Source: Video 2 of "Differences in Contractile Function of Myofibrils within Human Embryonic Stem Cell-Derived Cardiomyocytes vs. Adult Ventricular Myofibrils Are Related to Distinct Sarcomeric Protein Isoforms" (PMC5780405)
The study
The authors compare the contractile function of myofibrils inside human embryonic stem cell-derived cardiomyocytes with that of myofibrils from adult human donor ventricles, using the same micromechanical setup and solutions.

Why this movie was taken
It shows one stem cell-derived cardiomyocyte, demembranated with Triton X-100 (label "d-hESC-CM") and immunostained against α-actinin, which marks the Z-disks of sarcomeres. Single-channel fluorescence, shown in grey, one panel. In this setup a cell is mounted between a stiff needle (left) and a force probe (right), pre-stretched to a sarcomere length of 2.3 µm at 15°C, and exposed to a laminar flow of relaxing solution (very low calcium) or calcium-activating solution; a piezo-driven micropipette switches them in about 10 ms. The protocol also includes quick experimenter-imposed release and restretch of the preparation; whether and when these occur in this clip is not stated. Scale bar 9.935 µm. Frame interval and solution-change times are not given; many frames appear to be duplicates.

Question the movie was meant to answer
How do the myofibrils and their sarcomeres behave when the surrounding calcium is changed?

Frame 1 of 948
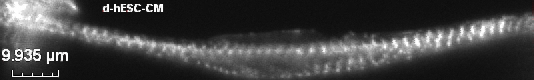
This is the contractile skeleton of one stem cell-derived cardiomyocyte, held between a stiff needle and a force probe. Triton has removed the membrane barrier, so the bath, rather than action potentials or the sarcoplasmic reticulum, sets the calcium at the myofibrils. α-Actinin marks the Z-disks, which anchor actin filaments of neighbouring sarcomeres; myosin and titin are present but unlabelled. When calcium binds troponin C, tropomyosin shifts, myosin heads pull on actin, and Z-disks draw together or, if the ends are held, tension rises. Lowering calcium shuts off the thin filaments and lets bridges detach. The experiment asks how evenly the sarcomeres in series do this.

The myofibrils are probably relaxed now: the cell bows between its mounts, where strong tension would pull it straighter, although drag from the perfusion stream could also bend it. Toward the probe, Z-disks form regular, aligned bands about 2 µm apart, near the 2.3 µm preset. Mid-cell, the myofibrils part into two bundles around a dim spindle, probably the nuclear region. Toward the needle, the striations are patchier and poorly aligned across the bundle, suggesting immature lateral registration. One still frame cannot establish the calcium level or force.

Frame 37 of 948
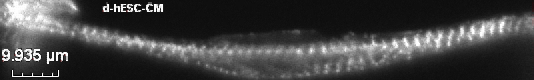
The sarcomeres are holding a mechanical steady state. Each Z-disk that can be followed toward the probe keeps its place and its spacing of roughly 2 µm, the two bundles around the presumed nucleus stay equally far apart, and the cell's bow neither deepens nor straightens. No shortening, lengthening or travelling wave passes along the myofibrils, so there is no sign of a calcium step or an imposed length change yet.

This stillness fits relaxing solution, with most thin filaments switched off and titin probably bearing much of the small resting tension. It also shows no spontaneous sarcomere oscillation, which other striated muscle preparations can show when partially activated. Stillness alone cannot rule out a steady contraction with the ends held, but the persistent slack-looking bow makes strong force unlikely. The interval therefore serves as a baseline for judging later Z-disk movements.

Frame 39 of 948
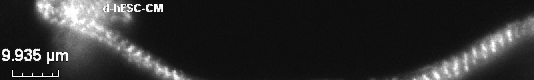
The cell has been slackened, most likely by an experimenter-imposed release rather than by its own contraction. Its needle-side attachment moves bodily toward the probe by at least 7 µm while the probe end stays nearly in place, and the cell between them sags so deeply that its middle, with the presumed nucleus, leaves the view. Contracting myofibrils would take up slack and flatten this bow. Drag from the perfusion stream may add to the sag, but would not easily explain the shifted attachment.

Near the probe, the Z-disks keep their regular bands, still about 2 µm apart and tilted with the bending myofibrils. The visible sarcomeres have therefore absorbed little of the length change, and buckling takes most of it. Without load, titin can recoil sarcomeres only to slack length, and further shortening needs cycling myosin. If calcium is high, or now rises, the sarcomeres should pull the bow straight; if they stay relaxed, the sag should persist.

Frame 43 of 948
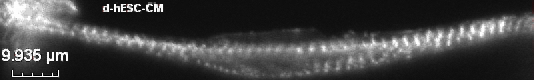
The cell has been passively restretched, most likely by the experimenter moving the needle. It stays slack and deeply sagged at first. The needle-side attachment then moves about 11 µm away from the probe, and the presumed nuclear region, with its two flanking bundles, comes back into view. Active shortening would instead flatten the bow by drawing sarcomeres together, or pull the ends closer; here one end moves outward.

Near the probe, Z-disks stand about 2.3 µm apart, compared with roughly 2.1–2.2 µm along the slack bundle. The difference is near the limit of measurement, but it suggests that the restretch first takes up the buckling, then slightly extends sarcomeres, probably loading titin. The Z-disks keep their banding, with no obvious tear or overstretched gap. The remaining bow suggests low tension, and the lack of straightening before the restretch fits relaxed sarcomeres, although that slack period may have been too brief to exclude slow shortening.

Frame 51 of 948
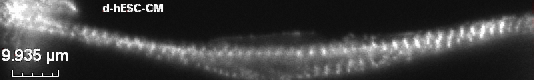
The sarcomeres hold their restretched length while the cell shows two different sideways responses. Straight after the restretch its middle lies slightly flatter than at rest, then settles by under 0.1 µm until about frame 49, as expected when passive tension, partly from titin, decays after a stretch. Between frames 49 and 51 it is pushed 0.3–0.4 µm deeper into the bow in a single step, and the lower bundle slips partly out of view. Both attachments stay nearly put, and Z-disks near the probe keep their spacing.

A step this abrupt is too fast for the stretch relaxation that preceded it, and rising myosin force would flatten the bow instead. A sudden change in perfusion drag is the likeliest cause, and moving the micropipette to swap solutions would produce one. This may therefore be the switch to activating calcium, although nothing in the image reports the solution itself. The sarcomeres have not yet answered: with the ends held, so small a deepening changes their mean length by well under 1%, and no group has shortened.

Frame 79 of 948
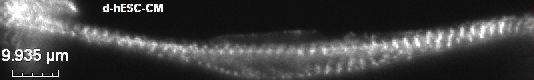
The sarcomeres probably begin to contract in this interval. The step into the bow finishes by about frame 55; the middle then reverses and rises smoothly by about half a micrometre, leaving a net rise of only a few tenths. Unlike a simple sway, the rise comes with movement along the cell: the patchy clusters between the needle and the presumed nuclear region slide about 0.3 µm toward the probe.

Sarcomeres at the probe-side edge of the nuclear region have shortened by about 1%, and those next along toward the probe by a little less, while the needle-side stretch has lengthened by under 1%. These are small changes, but sideways drag would not easily pull one half of the cell shorter and the other longer. Calcium binding troponin C, then myosin heads pulling on the newly exposed actin, would. In a companion recording of an adult myofibril bundle, a similar small kick is followed by obvious shortening of the striations and a pull on the probe. The better aligned sarcomeres toward the probe seem to be winning over the disordered ones toward the needle.

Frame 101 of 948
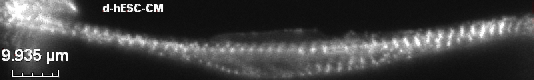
The contraction continues, and it is uneven along the cell. The presumed nuclear region and its bundles rise about 0.3 µm further out of the bow and slide another 0.1–0.2 µm toward the probe. At the probe-side edge of the nuclear region, sarcomeres are now about 2.5% shorter than at rest; the neighbouring aligned bands have shortened by about 1%, and the sarcomeres closest to the probe hardly at all. The disordered needle-side stretch is nearly 1% longer.

With the ends held, sarcomeres in series share one tension, so a segment can shorten only if slack in the bow is taken up or another segment gives. Both are happening here. The needle-side sarcomeres are probably weaker, perhaps because their myofibrils are poorly aligned, and so are stretched by their stronger neighbours. The steady, one-directional course fits cross-bridges building tension after calcium rises, rather than fluctuating drag. The changes remain too small to see as a twitch.

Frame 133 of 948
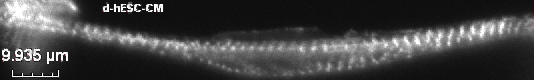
Tension keeps building, and the sarcomeres keep redistributing their lengths. The presumed nuclear region rises another 0.3 µm or so, at a gradually falling rate, and moves a further 0.15–0.2 µm toward the probe. Sarcomeres at its probe-side edge have gone from about 2.45 µm at rest to about 2.35 µm, a shortening of 4%. The next bands toward the probe have shortened by nearly 2%, whereas those at the attachment itself have changed by only about 0.5%. The patchy needle-side stretch is more than 1% longer.

The slowing course is what cycling cross-bridges produce as they approach a new balance between attachment and detachment. The probe end of the cell has also been drawn inward by a few hundredths of a micrometre, as a compliant force probe should be when the myofibrils pull on it. A fall in sideways drag could also help flatten the bow, but would not pull the probe inward.

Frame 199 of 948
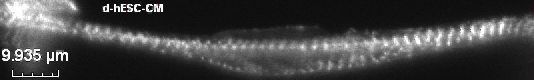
The myofibrils are still shortening toward the probe side, more slowly than before. The presumed nuclear region and its bundles rise together by another 0.3 µm and shift about 0.2 µm further toward the probe. Sarcomeres at the probe-side edge of the nuclear region are now about 6% shorter than at rest, at roughly 2.30 µm; those in the neighbouring bands are just over 2% shorter, and the needle-side stretch is about 1.5% longer. Along the nuclear region itself, the upper bundle has shortened by only about 1%.

A solution switch takes about 10 ms, so this slow course reflects the myofibrils, not the delivery of calcium. Thin filaments switch on quickly once calcium binds; force then builds at the rate that myosin heads attach, stroke and detach, and length redistribution between strong and weak sarcomeres adds a slower tail. The shift along the cell and the growing difference between segments make passive recoil or fading drag alone poor explanations.

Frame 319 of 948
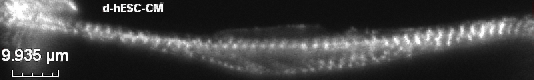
The contraction approaches its plateau. The presumed nuclear region moves only another 0.2 µm out of the bow over this long interval, and about 0.2 µm further toward the probe. Shortening at its probe-side edge has nearly levelled off at about 8%, with mean sarcomere length there about 2.25 µm. The aligned bands beside it are about 3% shorter than at rest, those nearest the probe about 1%, and the needle-side stretch is about 2% longer.

The sarcomeres are therefore not uniform: shortening is strongest just past the nuclear region and fades toward the probe, while the disordered myofibrils toward the needle have been stretched. As the stretched sarcomeres resist more, partly through titin, and the shortened ones approach a force balance with them, the redistribution slows. The remaining bow shows that tension, although raised, does not fully straighten the cell against sideways drag or its off-axis mounting, so the bow alone is a poor sign of relaxation.

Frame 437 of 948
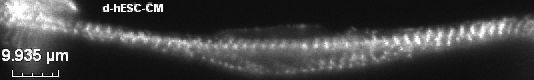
The myofibrils have reached a contracted steady state. The presumed nuclear region, its bundles and the needle-side clusters have all but stopped moving, about 1.1 µm out of the resting bow and up to 1.2 µm nearer the probe. Sarcomeres at the probe-side edge of the nuclear region have settled nearly 9% shorter than at rest, the adjoining bands almost 4%, and those at the probe about 1%; the needle-side stretch remains about 2% longer. The probe end is held about 0.05 µm inward.

This is close to an isometric contraction for the whole cell, with internal shortening paid for by stretched sarcomeres and by the flatter bow. Cross-bridges are probably cycling steadily, attaching as often as they detach, so constant tension can look like rest. No sarcomere is seen to pop or oscillate. The unevenness may come from myofibril alignment: the well-registered side shortens and the patchy side yields. This plateau is the reference against which a release, or a fall in calcium, should be judged.

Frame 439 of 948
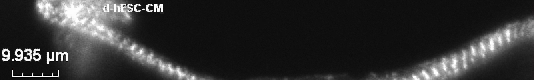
The contracted cell has been slackened, most likely by a second experimenter-imposed release. Its needle-side attachment moves bodily toward the probe by roughly 10–12 µm, as in the first release, while the probe end stays nearly in place. The presumed nuclear region sags almost out of view, a deepening that contraction could not cause.

For the same needle travel, the sag is shallower than in the first release by about a micrometre, and the edge of the nuclear region just stays visible. Active sarcomeres shortening without load would take up slack in this way, although the cell also starts a little flatter and shorter this time. Z-disks near the probe close from about 2.22 to 2.14 µm, about 4%, as titin and any cycling myosin shorten them. In other cardiac myofibril experiments, such a slackening and restretch during steady activation lets bridges shorten unloaded and break, so that the rate of force redevelopment can be measured (PMC11747208). That is probably its purpose here.

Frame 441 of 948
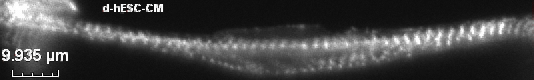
The cell has been restretched, most likely by the experimenter moving the needle outward, because its needle-side attachment moves 10–12 µm away from the probe while the probe end stays nearly in place. Myosin-driven shortening could not push one end outward. The cell returns to its contracted shape, not to its resting one: the presumed nuclear region lies within about 0.05 µm of where it was before the release, and sarcomeres at its probe-side edge are still almost 9% shorter than at rest.

Z-disks near the probe are back at about 2.22 µm, with no torn or overstretched sarcomeres. A change of about 0.08 µm in each of some 45 sarcomeres accounts for about a third of the needle's travel, so buckling takes up most of it. A quick restretch should detach many bridges, yet the length pattern built up during activation survives. Reattaching bridges would now be expected to restore any tension lost, perhaps with little visible movement, since the ends are fixed again.

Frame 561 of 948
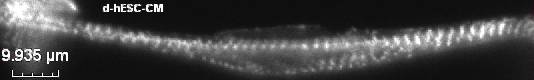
The sarcomeres hold their contracted lengths after the restretch. Over the first few frames the cell's middle settles by about 0.1 µm, sarcomeres at the probe-side edge of the nuclear region lengthen by a few tenths of a per cent, and the probe end eases outward by less than 0.01 µm. By the end of the interval those sarcomeres have shortened again to about 9% below rest, and the probe end has returned.

This fits a small loss of tension as strained bridges detach, followed by force redevelopment as heads reattach, although the changes sit near the limit of measurement. A similar brief settling followed the first restretch, so passive stress relaxation must contribute too. No large straightening recurs, and none is needed: the bow was already flattened by the contraction, and the restretch put the cell back at that length. The absence of movement therefore does not argue against activation; force redevelopment in a cell held at both ends is mostly invisible without a force trace.

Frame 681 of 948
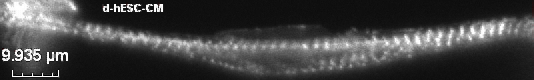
The myofibrils remain in the contracted steady state, with no visible change in shape. The presumed nuclear region and its bundles keep their place to within a few hundredths of a micrometre. Sarcomeres at the probe-side edge of the nuclear region stay about 9% shorter than at rest and those in the next bands about 4%, while the needle-side stretch stays about 2% longer.

Steady calcium with cycling cross-bridges would keep tension, and therefore the lengths, constant in this way. The uneven pattern does not run away: shortened sarcomeres creep by only a few tenths of a per cent, and no weak sarcomere is seen to be pulled out. Passive elements such as titin probably help to hold the stretched ones.

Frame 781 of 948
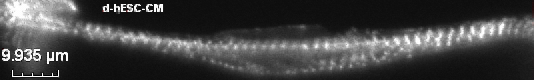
The sarcomeres did not visibly change, so the myofibrils keep up the same steady contraction. Both attachments hold, the shortened sarcomeres beside the presumed nuclear region and the stretched ones toward the needle keep their lengths, and the probe end is still drawn slightly inward.

The two bundles flanking the nuclear region keep their shape together, and neither is seen to slide past the other or yield while the other holds. That is expected if both sit in the same calcium and share the load. The stillness itself would fit rest just as well; what distinguishes it is that the lengths have stayed different from those at the start of the movie. Nothing suggests that force is fading.

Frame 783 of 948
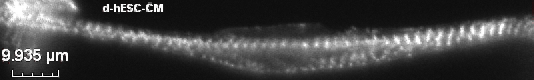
The solution around the cell has probably been switched again, this time back toward relaxing solution. Within two frames the bundles around the presumed nuclear region, and the clusters on its needle side, are lifted 0.2–0.3 µm out of the bow. This is the mirror image of the quick push into the bow before the slow contraction began, so a micropipette returning to its first position is the simplest explanation. Both attachments stay put, so it is not another release or restretch.

The lift does not look like new force. The clusters barely move along the cell, and sarcomere lengths do not change: those beside the nuclear region remain about 9% shorter than at rest and the needle-side stretch about 2% longer. If calcium has now been removed, troponin should switch the thin filaments off quickly, but bridges already attached would still hold tension until they detach, so the contracted pattern should outlast the switch for a while.

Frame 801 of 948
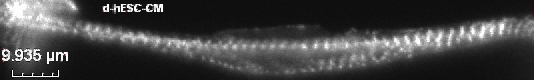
Relaxation begins, slowly at first. For a few frames after the quick lift the cell hardly moves; then the clusters and both bundles start to sink, cancelling most of the lift by the end of the interval. The movement also reverses along the cell: the middle slides about 0.15 µm back toward the needle. The sarcomeres that had shortened most, beside the presumed nuclear region, lengthen from about 9% to 8% below rest, and the probe end starts to ease outward.

Drag alone would not lengthen the shortened sarcomeres while the stretched needle-side ones recover, so tension is probably falling as bridges detach without replacement. In other cardiac myofibrils, relaxation starts with such a slow phase, set by cross-bridge detachment while sarcomeres stay nearly isometric, before a faster phase (PMC7932984). The delay here fits that first phase.

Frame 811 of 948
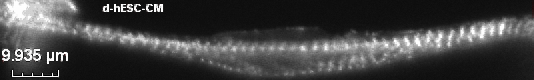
Relaxation enters its fast phase. In only ten frames the clusters and bundles sink 0.3–0.4 µm into the bow and slide about 0.15 µm back toward the needle, quicker than at any time during the slow contraction. Sarcomeres beside the presumed nuclear region lengthen from about 8% to 6.6% below rest, the aligned bands toward the probe from about 3.6% to 2.5%, and the stretched needle-side segment shortens slightly. The probe end has lost about three quarters of its inward pull.

In other cardiac myofibrils the fast phase starts when a few weak sarcomeres suddenly give and stronger ones are then stretched out in turn (PMC7932984). Here the shortened groups lengthen together, and no single sarcomere is seen to pop. One reason may be that this cell is wider and more branched than an isolated myofibril, so neighbouring sarcomeres average out any local give. Titin and other elastic elements probably help to drive the return as myosin lets go.

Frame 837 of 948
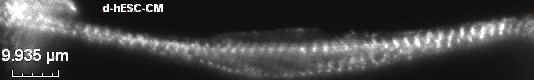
Relaxation slows toward its end. The clusters and the upper bundle sink another 0.2–0.3 µm into the bow, mostly in the first half of the interval, and the middle slides about 0.15 µm further back toward the needle. Sarcomeres beside the presumed nuclear region lengthen to about 6% below rest, the aligned bands to about 2% and those nearest the probe to about 0.5%. The probe end is back at its starting position, within measurement.

Active tension is therefore probably almost gone, because the probe is no longer drawn inward. The sarcomere lengths lag behind: once bridges have detached, only weak passive forces, partly from titin, remain to pull the shortened sarcomeres out and let the stretched ones recoil, and viscous resistance slows them. Bridges that have not yet detached could contribute to the lag.

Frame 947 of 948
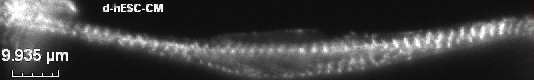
The myofibrils end the clip relaxed, but not quite as they began. The cell's middle settles another 0.15–0.2 µm and is again close to its starting depth in the bow. Along the cell the return is incomplete: the middle still lies about 0.5 µm nearer the probe than at the start, sarcomeres beside the presumed nuclear region are still about 5% short, and the needle-side stretch is about 1% long. Z-disks closest to the probe are back at their resting spacing.

Across the movie, the cell behaves as in one full cycle: a passive release and restretch, a slow contraction, a release and restretch on the contraction plateau, then a relaxation that starts slowly, speeds up and tails off. Contraction was nearly isometric for the cell as a whole but uneven inside it, the aligned side shortening while the disordered side was stretched. The residual difference is probably passive: with little tension left, titin re-centres the sarcomeres only slowly, and some rearrangement may last. Calcium and force are not imaged, so both are inferred from the movements.

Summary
Triton removed this stem cell-derived cardiomyocyte's membrane barrier, so bath calcium controls its thin filaments. Calcium-bound troponin lets myosin pull on actin, while titin probably carries much of the passive tension. α-Actinin reports Z-disk positions, not calcium or force. The movie gives no real times, only frame numbers.

The sarcomeres held steady in frames 1–37. A release and restretch at frames 39–43, most likely by the experimenter, left them at their resting lengths. A quick sideways push at about frames 49–55 probably marks the solution switch. The cell then contracted slowly to a plateau near frame 437: its middle rose about 1.1 µm out of the resting bow and moved up to 1.2 µm toward the probe. A second release and restretch (frames 439–441) returned it to the same contracted shape, which it kept to frame 781. A quick lift at 783, opposite to the first push, probably marks the switch back. Relaxation followed, slowly at first, fastest around frames 801–811, then tailing off to frame 947.

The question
When calcium probably rises, the sarcomeres contract nearly isometrically for the cell as a whole but unevenly inside it. At the plateau, sarcomeres at the probe-side edge of the presumed nuclear region are about 9% shorter than at rest (2.45 to 2.24 µm), the aligned bands beside them about 4%, and those at the probe about 1%. The disordered needle-side stretch is about 2% longer. The probe end is drawn about 0.05 µm inward and returns during relaxation, as active tension would require. When calcium probably falls, there is a short slow phase, then a faster joint re-lengthening without any single sarcomere seen to give. Solution changes and force are not shown. Contraction is inferred from shortening along the cell and the pull on the probe, which changing sideways drag would not easily produce; companion recordings show the same sequence more openly.

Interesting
First, the well-aligned side shortens while the patchy side is stretched. Poor alignment may make the needle-side sarcomeres weaker, although mounting damage or fewer myofibrils could do the same. My confidence is high in the pattern and low in its cause. Repeating the activation with the cell's ends swapped, and comparing many cells, would test it.

Second, tension seems to vanish before the lengths recover: by frame 947 the probe end is back, but the most shortened sarcomeres are still about 5% short. Slow passive re-centring by titin or lingering bridges could explain this. My confidence is moderate. A longer recording after calcium removal, with and without a myosin inhibitor, would separate them.

Third, for the same needle travel the second release sags less than the first. Active shortening probably takes up part of the slack, though the cell also began flatter. Spacing near the probe falls by about 4% in both releases, so buckling absorbs most of the travel. My confidence is moderate. Longer slack periods in each solution would show whether the sag keeps shrinking only when calcium is high.

